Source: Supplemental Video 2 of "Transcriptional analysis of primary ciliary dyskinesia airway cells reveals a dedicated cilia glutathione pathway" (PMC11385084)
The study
The authors compare cultured airway epithelial cells from patients with primary ciliary dyskinesia (a genetic disease of motile cilia), their mothers and healthy people, and examine where the glutathione-S-transferase GSTA2 is found in the cells.

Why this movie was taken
It is listed as normal human airway cells transduced with a lentivirus expressing GFP, beside a companion movie of cells expressing GFP fused to GSTA2, so it appears to be the GFP-only comparison. The main text cites both movies together under the fusion protein, so this role is inferred from the supplement's legend. Cells were differentiated at an air-liquid interface, which gives a mixed culture including multiciliated and secretory cells, and imaged live. The fusion constructs used a FOXJ1 promoter (active in multiciliated cells); the promoter for GFP alone is not stated. Green is GFP fluorescence; there is a single panel and no second marker. The file has 248 frames of 650 by 650 pixels; frame interval, total time and scale are not given, and no clock or scale bar is seen in the first and last frames.

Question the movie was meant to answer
Where is the green signal in living airway cells, and does anything in the field move or change over the recording?

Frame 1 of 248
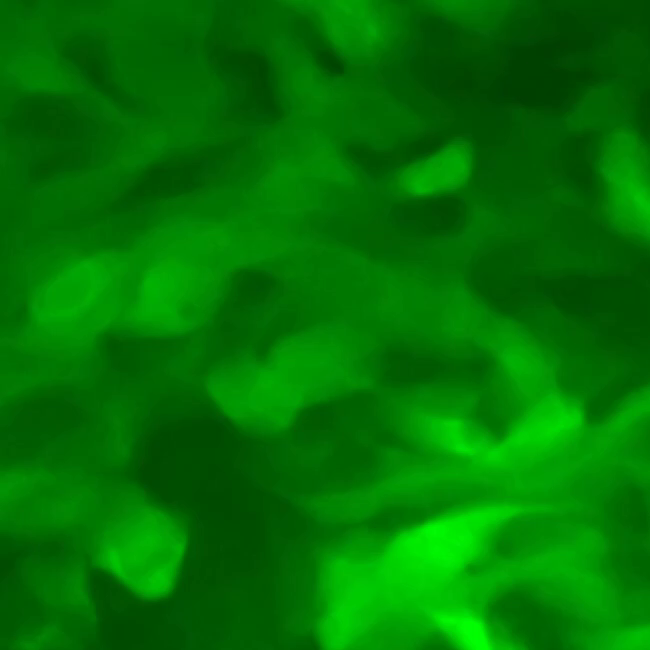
The airway epithelium here is a mixed sheet grown at an air-liquid interface: basal cells renew it, secretory cells release mucus and protective proteins, and multiciliated cells each carry many apical cilia whose beating propels that mucus. In primary ciliary dyskinesia this motility fails. The study asks where GSTA2, an enzyme that joins glutathione to reactive compounds, resides in such cells. GFP without GSTA2 is probably the comparison: small and soluble, it should diffuse through cytoplasm and nucleus, and can also enter cilia, so signal in a cilium would not by itself show targeting.

At the start, GFP fills whole cell bodies rather than marking one structure. Expression is mosaic, with a few bright, angular or tapering cells beside dim neighbours, as expected when lentiviral uptake, integration site and promoter activity differ between cells. One cell shows an oval interior outlined by a brighter rim, possibly its nucleus within the cytoplasm. The tapered shapes may be cells squeezed between neighbours or seen obliquely; out-of-focus light from this thick layer blurs their borders. No ciliary tuft is resolved, so GFP alone does not identify the cell types, and beating can be judged only from later frames.

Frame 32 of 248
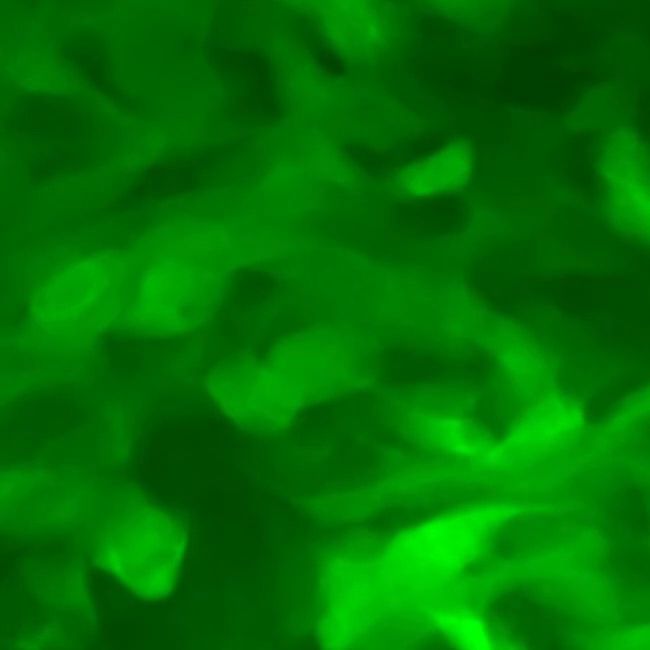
The labelled epithelial cells hold their places and shapes across this interval, and GFP stays spread through the same cell bodies at much the same strength. The bright tapered cells, the dim neighbours and the cell with the rimmed oval keep the same outlines, with only slight softening and sharpening that does not build in any direction. This is what a soluble protein at steady state would look like: individual GFP molecules probably keep diffusing within each cell, but with no net flow the pattern stays constant.

No sweeping or flickering fringe appears beside any bright cell, so these frames give no evidence of GFP in beating cilia. They do not show that cilia are absent or still: cilia could lie outside the focal plane, hold too little GFP to stand out against the bright cytoplasm, or belong to unlabelled cells. Because the frame interval is unknown, the stillness cannot be turned into a rate either.

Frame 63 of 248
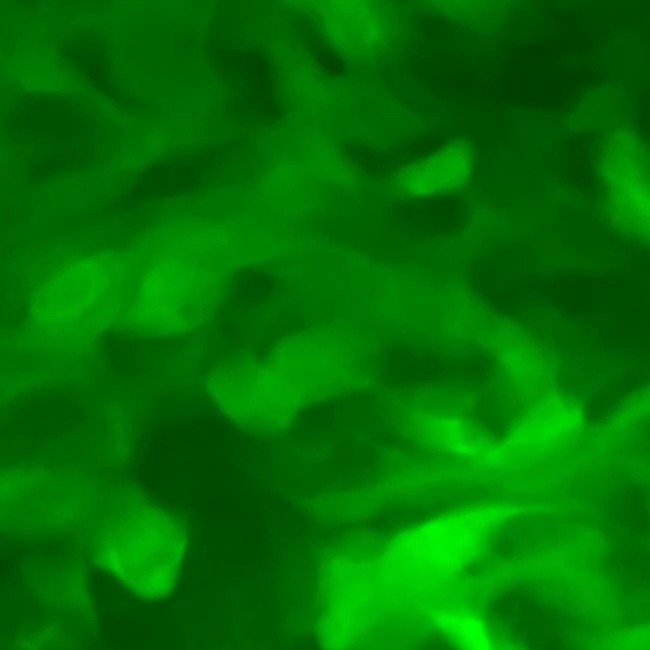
The labelled cells again show no visible change: the bright tapered cells, their dim neighbours and the rimmed oval keep their outlines, positions and approximate brightness. No cell visibly divides, rounds up or leaves the sheet, and no moving fringe appears beside a bright cell.

The steep difference between adjacent bright and dim cells also persists, so GFP is not visibly spreading from one to the next. That fits known epithelial biology: gap junctions pass ions and molecules up to about 1 kilodalton, whereas GFP is about 27 kilodaltons, so each cell probably keeps what it makes. Junctions between neighbours probably also help hold the sheet in place, though they are unlabelled here, and the unknown interval may simply be too short for cells to rearrange.

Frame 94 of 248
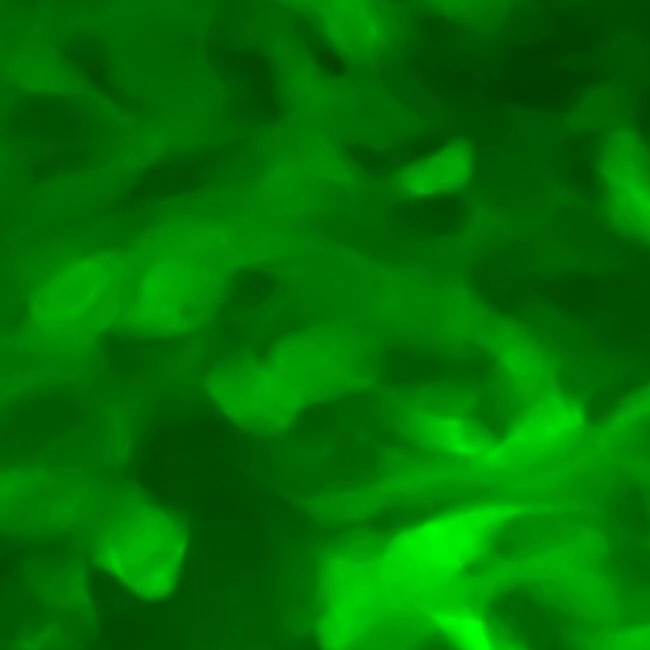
The labelled epithelial cells remain in place: the tapered cells, the two-lobed bright region in the middle and the cell with the rimmed oval keep their outlines and positions, and GFP neither gathers into a new structure nor drains from one. All the bright cells soften together for a few frames around frame 80, then recover. A change shared by separated cells points to focus or vibration rather than contraction or migration.

GFP brightness is falling very slowly, by about 1 percent since the start and by nearly the same fraction in bright cells, dim cells and dark areas. Such an even loss is what mild bleaching or a fading lamp would give, and no single cell is losing its GFP. Enhanced GFP is known to be stable enough in human cells that two hours without protein synthesis does not lower its fluorescence (PMC545601), so a short recording would probably reveal neither synthesis nor turnover. Still no moving fringe is resolved, which leaves ciliary activity undetermined, since cell bodies can stay almost still while cilia beat above them.

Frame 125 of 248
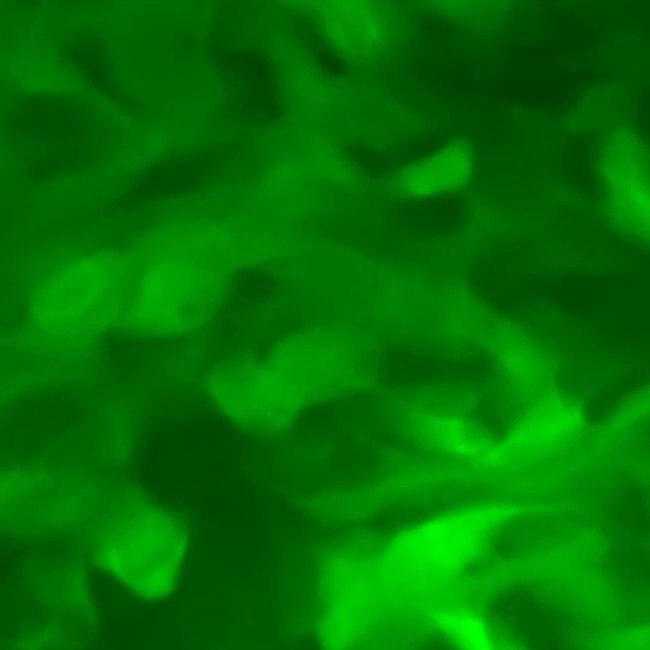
The labelled epithelial cells again show no lasting change: the tapered cells, the two-lobed bright region and the strap-like cells beside them keep their outlines, and GFP stays distributed as before. The rim of the oval-centred cell looks crisper in some frames and softer in others while its size and place hold, so this is more likely a slight focus change than GFP moving between compartments. The oval interior stays filled with GFP. If it is the nucleus, that fits a protein small enough to pass through nuclear pores by diffusion.

Ciliary activity remains unresolved. Human airway cilia typically beat around 10 times a second at body temperature, so an exposure longer than one beat would average a GFP-filled tuft into a faint haze, which could not be told from the out-of-focus light here. The constant cell bodies therefore say little about whether cilia above them are moving.

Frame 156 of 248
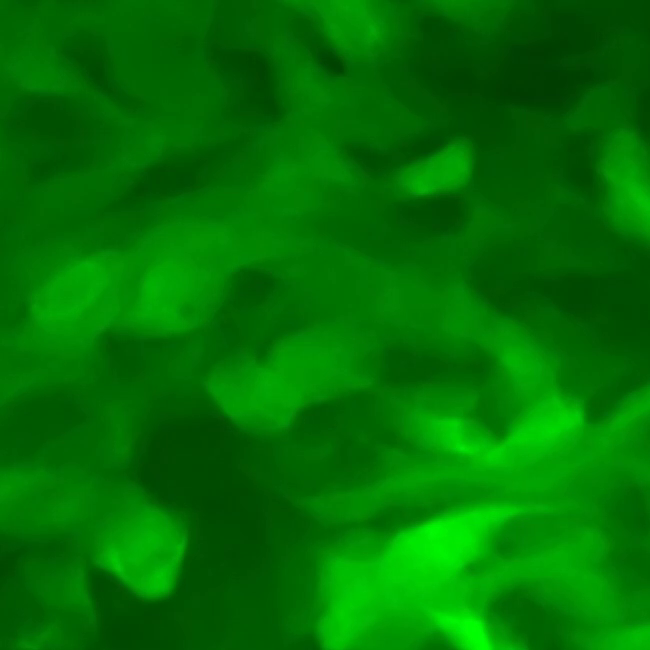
The labelled epithelial cells still show no lasting change: the tapered cells, the two-lobed region and the strap-like cells hold their outlines, while GFP fades only by a fraction of a percent. Cells across the whole field soften together at frames 128 to 131, the strongest such episode so far, and are crisp again within a few frames. A shared, quickly reversed change is not GFP moving between compartments in any one cell. No moving fringe appears.

The cell beside the rimmed oval contains a small dark spot near its lower edge, about a fifth dimmer than the cytoplasm around it and steady in place and depth. Soluble GFP cannot cross intact organelle membranes, so the spot may be a vacuole or a cluster of secretory granules that excludes it; a fold or an overlying unlabelled structure would look similar. The larger dark area earlier called a gap also keeps its shape. It need not be a break in the sheet, since cells that took up no virus or express little GFP would look just as dark.

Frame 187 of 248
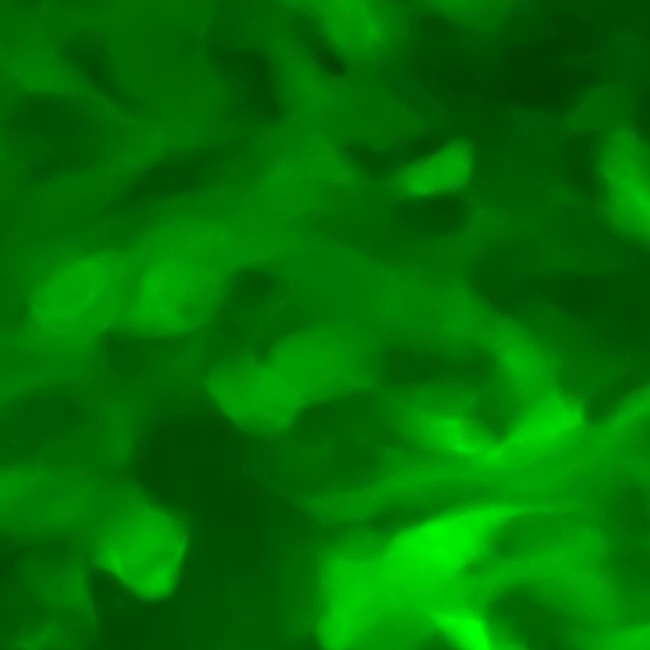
The labelled epithelial cells still show no lasting change: GFP fills the same cell bodies at similar strength, and the bright tapered cells keep their contacts with the strap-like cells beside them.

The rimmed oval's edge is softer at frames 186 and 187 than at frame 156, as are the margins of bright cells all over the field. The epithelium has passed through several such softenings in this interval, each lasting only a frame or two. The neighbouring cell's dark spot keeps its place and about the same depth, so nothing suggests a vacuole filling or emptying. Because distant cells soften together, the cause probably acts on the whole field. Beating cilia can jostle an airway culture and might rock the sheet slightly, but stage, focus or fluid vibration would do the same more simply, so this is not evidence of beating. No moving fringe is resolved beside any cell.

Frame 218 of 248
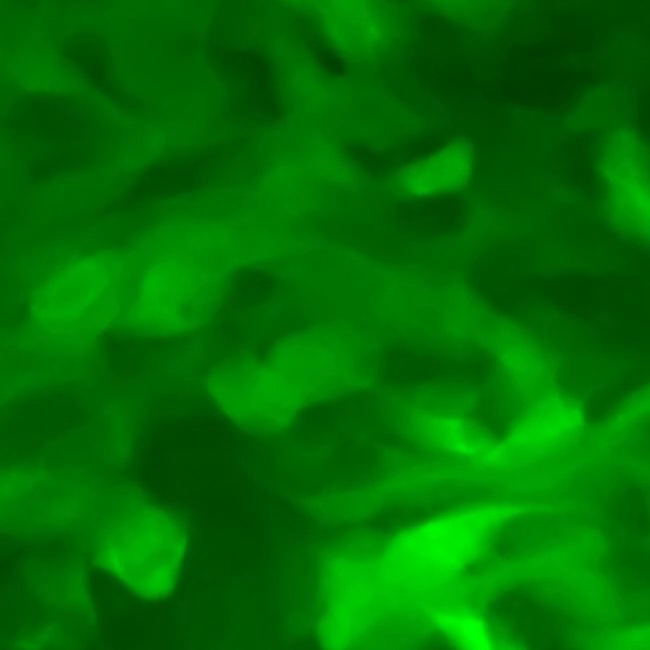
The labelled epithelial cells still show no lasting change: GFP fills the same bodies at about the same strength, and the bright tapered cells keep their contacts with the strap-like cells. Their margins and the rimmed oval are crisp at frame 218, but this is not one slow recovery. The whole field has softened and sharpened several times since frame 187, usually for only a frame or two and with no clear rhythm. That fits brief vibration or focus jitter rather than GFP redistribution.

The neighbouring cell's dark spot keeps the same position and depth throughout, which suggests a persistent GFP-excluding structure, though a fold remains possible. The oval's rim is also ambiguous: it could be cytoplasm around a nucleus, or the edge of a rounded cell.

If this is the GFP-only comparison, its diffuse filling is a useful baseline: a fusion protein concentrated in cilia or another compartment would have to stand out from this pattern. No moving fringe is resolved, so ciliary beating remains undetermined.

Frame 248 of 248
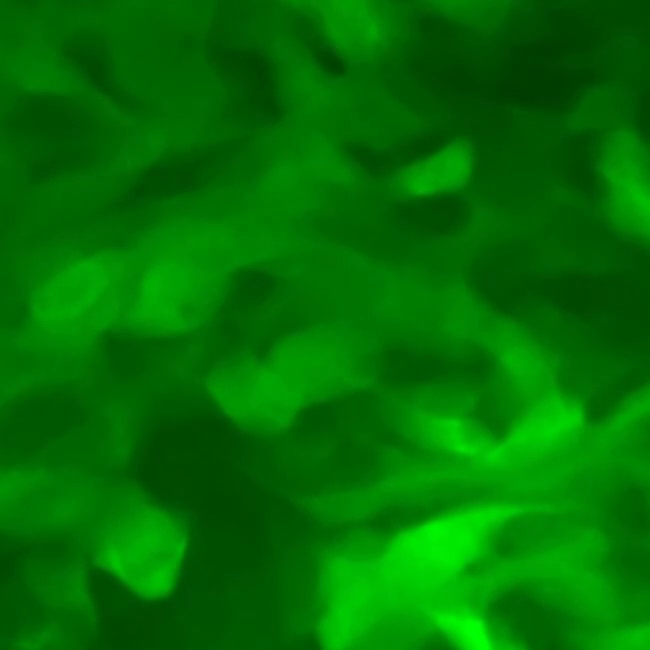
The labelled epithelial cells end the recording much as they began: GFP fills the same cell bodies in the same mosaic pattern, and no cell visibly divides, leaves the sheet or moves relative to its neighbours. Cell edges have shifted by about a hundredth of a cell width or less, and GFP has faded evenly by a little over 2 percent since the start. The brief, shared softenings continue to the end without an evident rhythm, and the oval and dark spot keep their places. Nothing ties the softenings to cilia.

For the movie's question, GFP is seen in cell bodies, with no resolved ciliary tuft and no lasting redistribution. This fits a soluble protein with no strong binding site. In the companion movie of GFP-GSTA2, several cells show tufts of fine strands that shimmer more than the evenly filled cells around them; no patch here shimmers like that. It does not show that GFP is kept out of cilia: GFP-sized proteins are known to enter cilia (PMC3765448), and a cilium is only about a quarter of a micrometre wide, so a little GFP inside could be lost in blur from bright cytoplasm. A fair comparison would therefore need matched focus at the apical surface and preferably a ciliary marker.

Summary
Airway epithelium combines basal cells that renew it, secretory cells that supply mucus and multiciliated cells whose beating cilia move that mucus. The movie shows part of such a culture making GFP, though GFP alone does not identify the cell types. Frame 1 shows bright tapered, angular and strap-like cells beside dim ones, a mosaic probably reflecting unequal viral uptake or expression. GFP fills cell bodies, as expected of a small soluble protein that diffuses freely and binds little.

From frame 1 to 248 the labelled cells keep their outlines and contacts, with edges shifting by about a hundredth of a cell width or less. None visibly divides, migrates or leaves the sheet, and bright and dim neighbours stay distinct. GFP fades by a little over 2 percent, almost equally in bright cells, dim cells and dark areas, probably through mild bleaching or a fading lamp. Cells across the whole field soften together for one to a few frames at irregular intervals, most strongly around frames 80 and 130, and recover each time. This is probably vibration or focus jitter, not GFP redistribution. Without a frame interval, the elapsed time and any rates remain unknown.

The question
The movie answers the question partly. GFP lies diffusely in the bodies of some cells, clearly from frame 1 to 248, and no ciliary tuft is resolved. Whether it also fills nuclei is uncertain, because the rimmed oval is not confirmed as one. Nothing moves lastingly; the only changes found are the slow even fading, a tiny drift and the brief shared softenings.

In the companion movie, GFP-GSTA2 marks tufts of fine strands in several cells, as well as filling other cell bodies evenly. Those tufts shimmer several times more than the cell bodies around them, even when that movie is blurred toward the softness of this one. No patch of GFP here shimmers in that way. The two movies differ in focus, sharpness and length, so this is suggestive of ciliary enrichment by the fusion, not proof. The movie cannot show whether GFP enters cilia at low level or whether cilia beat, since the focal plane, exposure and frame interval are unknown and out-of-focus light is strong. Diffuse filling suits a GFP-only comparison, but that role is inferred.

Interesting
1. Several bright cells are tapered or strap-like (frames 1 to 248), unlike the compact outlines usual when a mature airway sheet is viewed from above. They could be flattened, poorly differentiated cells, or columnar cells seen obliquely in a fold. Confidence is high for the shapes, low for the cause. Confocal stacks with keratin 5, acetylated tubulin and a junction marker would distinguish these.

2. A dark spot persists in the cell beside the rimmed oval (frames 1 to 248), about a fifth dimmer than its surroundings and steady in place. It could be a GFP-excluding vacuole or granule cluster, or a fold. Confidence is high that it is a lasting feature, low about its identity. Live membrane, lysosome and mucin-granule markers, plus a nuclear dye for the oval, would test this.

3. Cells far apart soften together in about a fifth of the frames. Beating cilia could rock the sheet, but the lack of an evident rhythm and the shared timing suit stage or focus vibration better. Confidence is high for the shared timing, low for a ciliary cause. Fast timed imaging with fixed beads, before and after ciliary arrest, would test it.

